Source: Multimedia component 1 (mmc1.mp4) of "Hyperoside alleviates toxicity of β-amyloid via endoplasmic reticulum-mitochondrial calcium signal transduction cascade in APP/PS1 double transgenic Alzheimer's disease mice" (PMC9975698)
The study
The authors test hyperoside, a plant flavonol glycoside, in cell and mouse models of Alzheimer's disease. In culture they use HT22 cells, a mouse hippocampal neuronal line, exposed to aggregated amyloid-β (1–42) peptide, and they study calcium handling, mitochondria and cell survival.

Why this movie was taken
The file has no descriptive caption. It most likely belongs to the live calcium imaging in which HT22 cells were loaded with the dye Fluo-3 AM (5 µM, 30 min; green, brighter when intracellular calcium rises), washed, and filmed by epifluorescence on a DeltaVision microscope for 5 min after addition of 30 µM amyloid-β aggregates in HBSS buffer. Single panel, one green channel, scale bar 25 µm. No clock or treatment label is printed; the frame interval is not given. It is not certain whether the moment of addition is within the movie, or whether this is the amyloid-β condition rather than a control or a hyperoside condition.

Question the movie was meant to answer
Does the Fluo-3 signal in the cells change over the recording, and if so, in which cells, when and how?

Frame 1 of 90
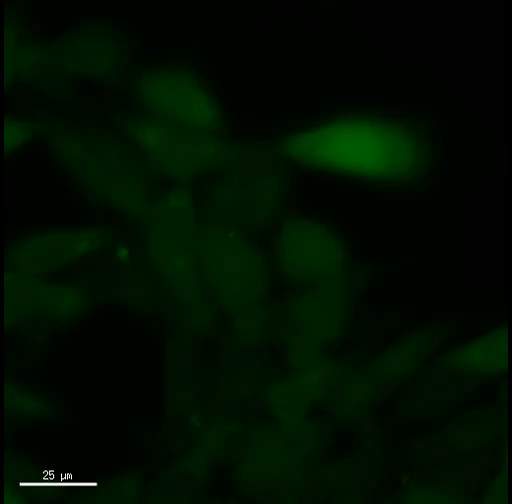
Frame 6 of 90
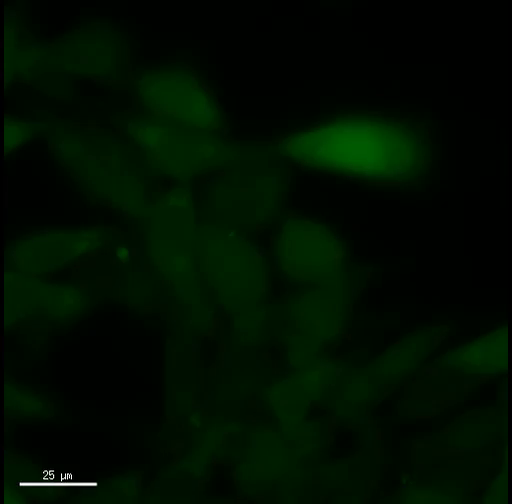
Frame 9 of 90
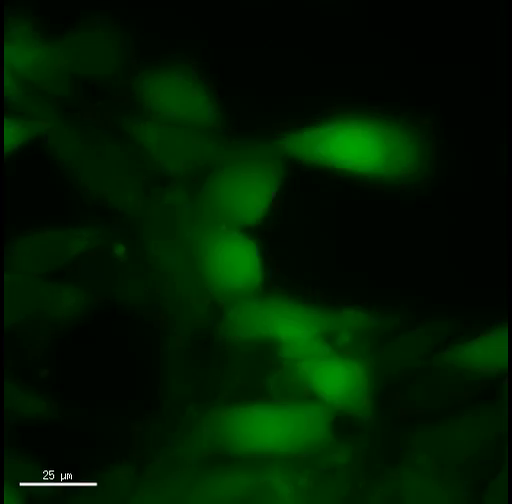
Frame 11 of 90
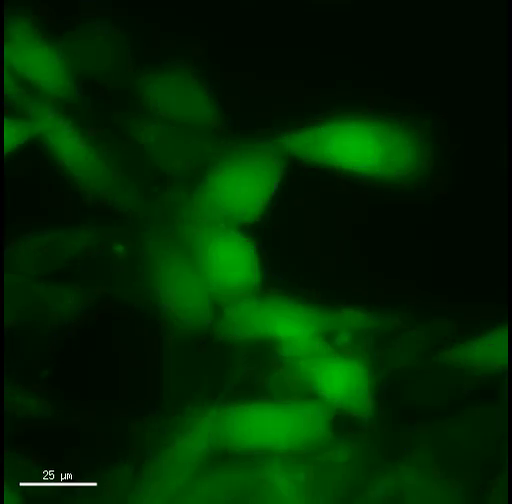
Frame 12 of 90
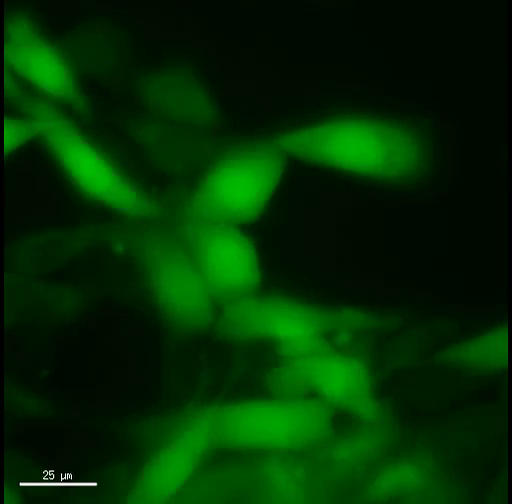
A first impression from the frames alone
The slanted spindle lights from the end far from the bright inner-edge pair, suggesting at least two separate starting points. In frame 11 the spindle's upper end, beside the far-upper and left-border cells, is bright. Its lower tip, which runs toward the inner-edge pair, stays dark although that pair has been bright since frame 9. By frame 12 the whole length is bright. If calcium passed across every contact, the lower tip should have lit first. Inference: the inner-edge pair did not pass its signal to this cell, and the upper group is a second, later focus. That focus could come from local ATP, junctions with the upper cells, or a process or receptor patch at that end. A stimulus bathing the whole cell would more naturally raise it all at once, unless one end is more sensitive.

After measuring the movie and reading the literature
One spindle cell lights from its outer end
In one film of mouse nerve-like cells, one spindle-shaped cell brightens from its outer end inwards, although other bright cells lie nearer its inner end, so the calcium rise probably began in at least two places; what started it is untested.

What could not be tested comes first: there is no second movie, no vehicle control and no blocker, and the supplementary panel for this experiment cannot be opened. No cause can be assigned.

The observation itself holds, in one cell and one distinct image. Between the dark state (frame 10) and the lit state (frame 12), frame 11 shows the spindle's upper third at about 0.7 of its rise and its lower tip at about 0.12, with a smooth slope between. Thickness and dye load cancel in the ratio, the slope is the same across the width, the cell stays put, and mixing its neighbours in time does not reproduce the frame.

The interpretation holds in part. The upper-left cells are not a later group: both were rising in frame 9, together with the inner-edge pair, while the spindle's middle and lower part had not moved. The lower tip is later than the spindle's top and later than the pair. One source does not fit: timing rises with distance from the right-hand side, then falls again in the upper-left, and a second source just off the left edge improves the fit. Two or more origins are therefore likely. That the pair failed to pass a signal is not shown; the cell between them was still rising in frame 11, and the spindle may have been reached from above first.

Between frames 8 and 9 a round cell near the pair vanishes for good. That spot is among the best 0.7% of possible single origins, which makes a mechanical or damage signal worth considering. The evidence is mixed. Only 4 of 10 cells light in a direction pointing away from it, two of those four are weakened by cell movement, three cells outside the upper-left group point sideways or towards it, and distance explains only about a fifth of the timing. I had first read the timing as two visibly converging fronts; that is withdrawn. Patchy arrival of amyloid is equally compatible.

The paper's readable text and Figs 7, 9 and 10 report overall intensity and population means, not order of onset. Waves from touched or disturbed cells, and meeting waves from two stimuli, are known elsewhere. What remains is one HT22 example, a modest new case of a known kind, and a reason to ask for a vehicle-addition control with apyrase.

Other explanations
1) One wave crossing every contact from the inner-edge pair: against it, the lower tip nearest the pair is last, and 2 of 2 upper-left cells rose in frame 9. A path outside the focal plane or frame is not excluded. 10%.
2) Patchy or swept reagent front: a plane explains almost no timing (R2 0.05), against a simple sweep. A turbulent bolus or settling aggregates could still create several onset places and is compatible with 'two origins'. As the cause: 30%.
3) Uniform stimulus with a more sensitive upper end: explains the spindle alone; cell-to-cell scatter in timing is large, so this stays possible. 15%.
4) Overlapping second cell: the left-border process crosses the first ~25 px, but the gradient lies beyond it, spans the width and shares the later axis. 5%.
5) Codec, blend, focus or thickness artefact: checks argue against. 5%.
6) The pair did pass a signal, only later: NOT excluded. The cell between pair and spindle was still rising in frame 11, so the spindle may simply have been reached from above first. 'Did not pass' is not shown.

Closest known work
Nearest opened: PMC3531288 (passages): two mechanical stimuli in endothelial chains, pulses meet and do not cross (25 of 26 experiments). Same: more than one origin among touching cells. Differs: deliberate stimuli, endothelium, many repeats.
PMC5640625 (passages): touch-evoked astrocyte waves by gap junctions near and ATP far, 9-23 um/s. Differs: one deliberate source, pharmacology.
PMC5610203 (passages): review, medium displacement and washing release ATP from cultured cells. Same possible confound; no amyloid film.
PMC4995397 (passages): local amyloid oligomer dosing gives calcium influx in single cells; ATP leakage suggested.
PMC9138537 (passages): amyloid responses in primary neurons amplified by synaptic networks; single-cell traces, no in-cell front in the passages read.
Abstract openings only: PMC6205812, PMC5553643.
Left as new: one HT22 cell with an end-to-end front in an amyloid film. Ten searches returned no HT22 wave paper; they cover open titles and abstracts only.

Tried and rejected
Rejected as causes of the half-lit image: frame blending, block copying, field shift, overlapping process.
Rejected for the field: a planar sweep (R2 0.05) and one radial source (R2 0.18).
My own first claim, withdrawn: that the inner-edge pair clearly lit from its right edge leftward and that two fronts visibly converge on the tip. The motion check leaves 1 of 3 supporting cells, and values in the gap may be glow from neighbours.
Wave speed: only a lower bound, ~28 um in one source interval, ~6 um/s if the interval is 5 s (inference). A check failed on a missing module.

